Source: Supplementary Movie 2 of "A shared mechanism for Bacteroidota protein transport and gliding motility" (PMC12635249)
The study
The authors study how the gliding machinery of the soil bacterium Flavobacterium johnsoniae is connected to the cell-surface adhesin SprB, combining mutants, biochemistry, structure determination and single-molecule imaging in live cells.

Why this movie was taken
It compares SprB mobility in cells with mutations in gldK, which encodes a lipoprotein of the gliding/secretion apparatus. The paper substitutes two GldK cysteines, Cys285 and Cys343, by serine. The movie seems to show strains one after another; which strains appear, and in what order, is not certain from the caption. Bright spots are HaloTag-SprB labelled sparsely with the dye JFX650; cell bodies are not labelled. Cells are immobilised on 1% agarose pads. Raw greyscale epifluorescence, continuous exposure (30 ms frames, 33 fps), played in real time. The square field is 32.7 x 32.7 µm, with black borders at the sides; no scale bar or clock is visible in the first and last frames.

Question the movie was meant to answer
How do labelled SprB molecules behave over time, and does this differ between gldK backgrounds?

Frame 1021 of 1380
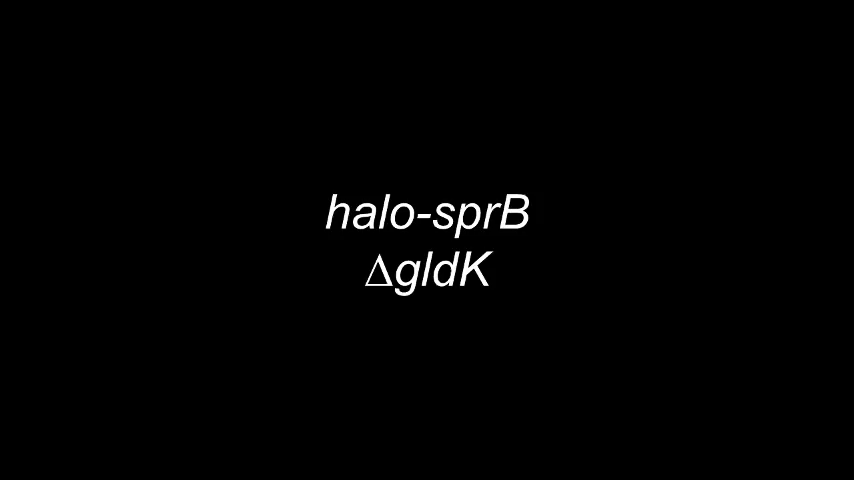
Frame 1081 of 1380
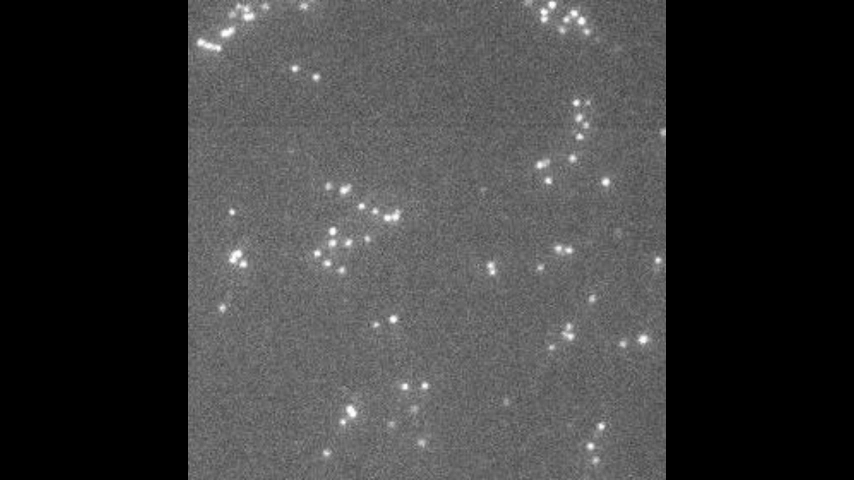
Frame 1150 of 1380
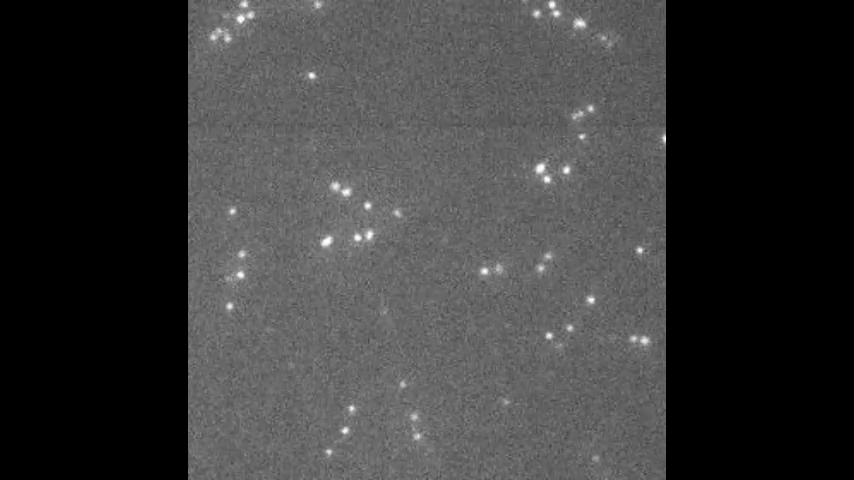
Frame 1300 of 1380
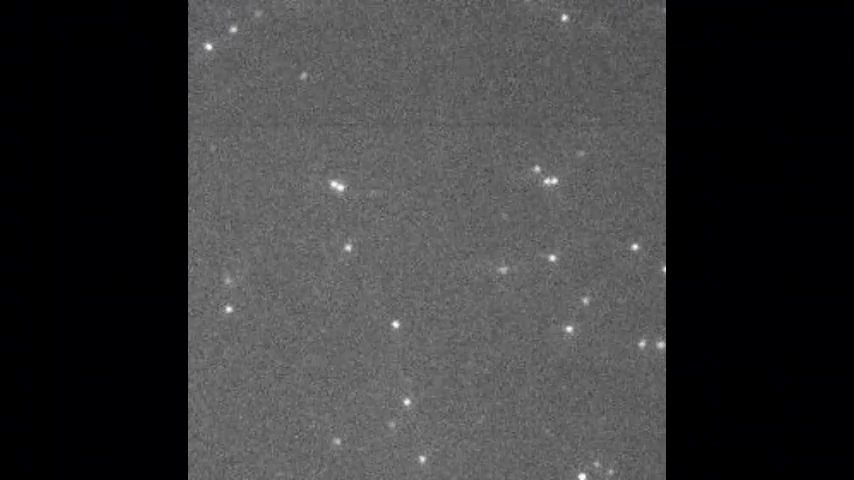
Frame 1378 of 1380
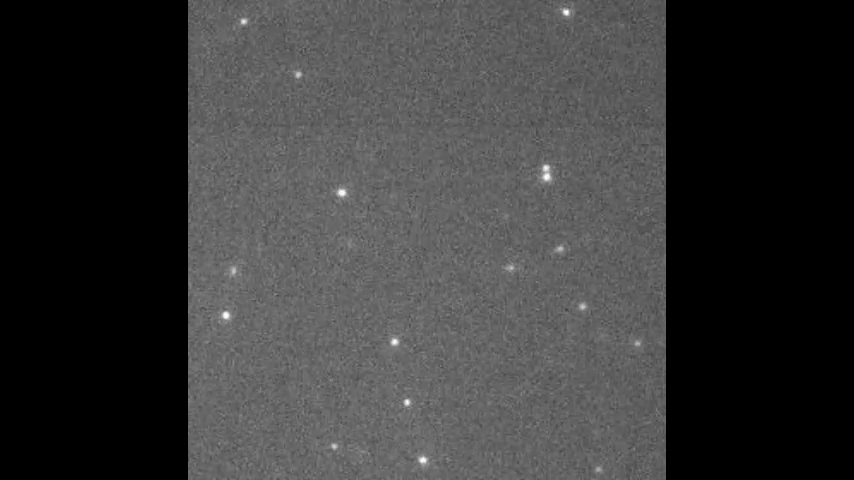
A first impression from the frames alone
Plentiful, mobile SprB label in a strain expected not to secrete SprB. Seen: about 75 spots at first view, many in files or clusters, most changing position afterwards. Established: gldK mutants are reported unable to secrete SprB. Either some SprB reaches the surface without GldK or the membrane-permeant type of dye labels protein inside. Which is true decides whether a label count can report export in the other strains. Slow, compact motion is odd for a free periplasmic protein and may reflect SprB size or membrane association.

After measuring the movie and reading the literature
Undelivered adhesin is labelled inside non-secreting cells
In one field of bacteria lacking GldK, many tagged adhesin molecules light up and wander without direction in cell-sized areas, most likely because the adhesin is made but trapped beneath the outer membrane where the dye can reach it; the paper's own protease test shows the trapping.

SprB normally crosses the outer membrane through the Type 9 system and then rides a helical track. Tests that would place the imaged spots directly (impermeant dye, untagged cells, protease on the imaged cells) cannot be run on a movie and I found none in the paper, so the compartment is inferred from a blot.

Seen: the clip captioned 'halo-sprB ΔgldK' starts with 73 spots and ends with 17; 69 of those at the start survive a strict threshold. Of 115 measurable tracks, 96 move and 19 hardly do. D is about 0.05 µm²/s, 0.037-0.061 by linking choice. Straight runs occur in 5 of 73 tracks, against 5.5 expected when steps are shuffled, whereas wild type and C285S exceed their shuffles. So movement is undirected. 101 of 116 tracks lie in elongated patches, a partly circular measure.

Two other deletions that block SprB export, ΔsprF and ΔporG, also carry plentiful undirected label, though with more near-immobile tracks (82 of 192; 57 of 151). Spot number is no guide to export: the exporting C285S field starts with 67 spots, ΔgldK with 71, ΔporG with 66, wild type with 33. Cell number, bleaching history and display scaling are uncontrolled, with one field per strain.

The reader offered two readings. The paper's Fig. 3d decides for trapping: tagged SprB survives proteinase K in intact ΔgldK cells until Triton is added, while in wild type it is cut. Fig. 3e plots tangled ΔgldK tracks, and the text assigns isotropic movers in ΔsprF, C343S and porG strains to non-exported periplasmic SprB. External ligand labels periplasmic HaloTag in E. coli, and antibody sees no SprB foci on ΔgldL cells. The blot used a shortened SprB, and could miss a few percent on the surface; the 19 near-immobile tracks cannot be assigned by motion.

The nearest known work is the source itself. What I add is only numbers. The authors call this motion rapid, which holds against stalled exported adhesin (C343S: 22 of 85 mobile), but it is slow in absolute terms, near values published for some bacterial membrane proteins. Whether size, crowding, membrane association or translocon docking (SprA is immobile) sets this speed is untested.

Verdict: real, ordinary, and already tested and plotted in the source paper. HaloTag spot number should not be read as surface export.

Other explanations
1. A meaningful share of SprB on the surface without GldK: about 4%. FOR: a blot can miss a few percent; 19 of 115 tracks near-immobile. AGAINST: no Halo fragment visible with protease alone in ΔgldK, though visible in C343S; no excess of straight runs (5 of 73 against 5.5 expected). Surface SprB diffusing freely would also pass the motion test, so the blot is the deciding evidence.
2. Free dye or debris: about 2% for most spots. FOR: no untagged control found; isolated static dots exist, clearest in ΔsprF; 15 of 116 tracks fall outside elongated footprints. AGAINST: 96 of 115 tracks mobile, mostly in cell-like patches.
3. Cytoplasmic precursor or a freed tag: about 1% for most spots, not excluded for some. AGAINST: D near 0.05 µm²/s is slow for a small soluble fragment (inference).
4. Leaky ΔgldK cells: a route for dye, compatible with trapping. AGAINST gross lysis: GroEL persists with protease and no Triton; damage letting only dye through is untested.

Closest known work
Nearest: PMC12635249 (source, opened). Same strain, same movie: protease protection and plotted tracks. Left as new: only D values, counts and the shuffled-step test.
PMC10994853 (opened): HaloTag-SprB448 protease protection in translocon mutants; tracks SprA and SprE, calls SprA immobile, reports substrates accumulating on SprA without the motor. I saw no tracking of non-exported SprB.
PMC8986121 (opened): no SprB foci with outside antibody in ΔgldL. Same kind of block; different gene and label.
PMC4800872 (opened): periplasmic DsbA-HaloTag labelled by external TMR ligand in live E. coli. Different species and dye.
PMC3813593 (opened): FRAP in P. aeruginosa; membrane fusion OpmQ 0.11 µm²/s, TonB with PVD-Fe 0.05. Context for slow envelope diffusion only.

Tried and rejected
Against my reading or narrowing it: (a) Spot number does not separate exporters from non-exporters in either direction. At the start: non-exporters 131, 71, 66; exporters C285S 67, sprF C326A 58, wild type 33, porG C227S 28. My earlier statement that non-exporters show more label is withdrawn. (b) D changes from 0.037 to 0.061 with linking radius; a faster minority could be lost, although blur alone does not hide molecules up to 3 µm²/s in simulation. 86% of detections are in tracks. (c) Near-immobile tracks: 19/115, 82/192 and 57/151 in the three deletions. (d) The straight-run score has a high chance rate in fast strains (wild type 46 of 78 against null 37.8), so it is useful only against its shuffle. (e) Footprint confinement is partly circular. (f) Fast spot loss in ΔgldK and ΔsprF but not ΔporG is not a property of trapped SprB; background also falls in those two clips, so a start near illumination onset is likely but inferred.
Rejected: compression or filter artefacts (negative peaks vanish at 8-10 SD). Comparing docking between deletions: frame spacing, debris and single fields confound it.

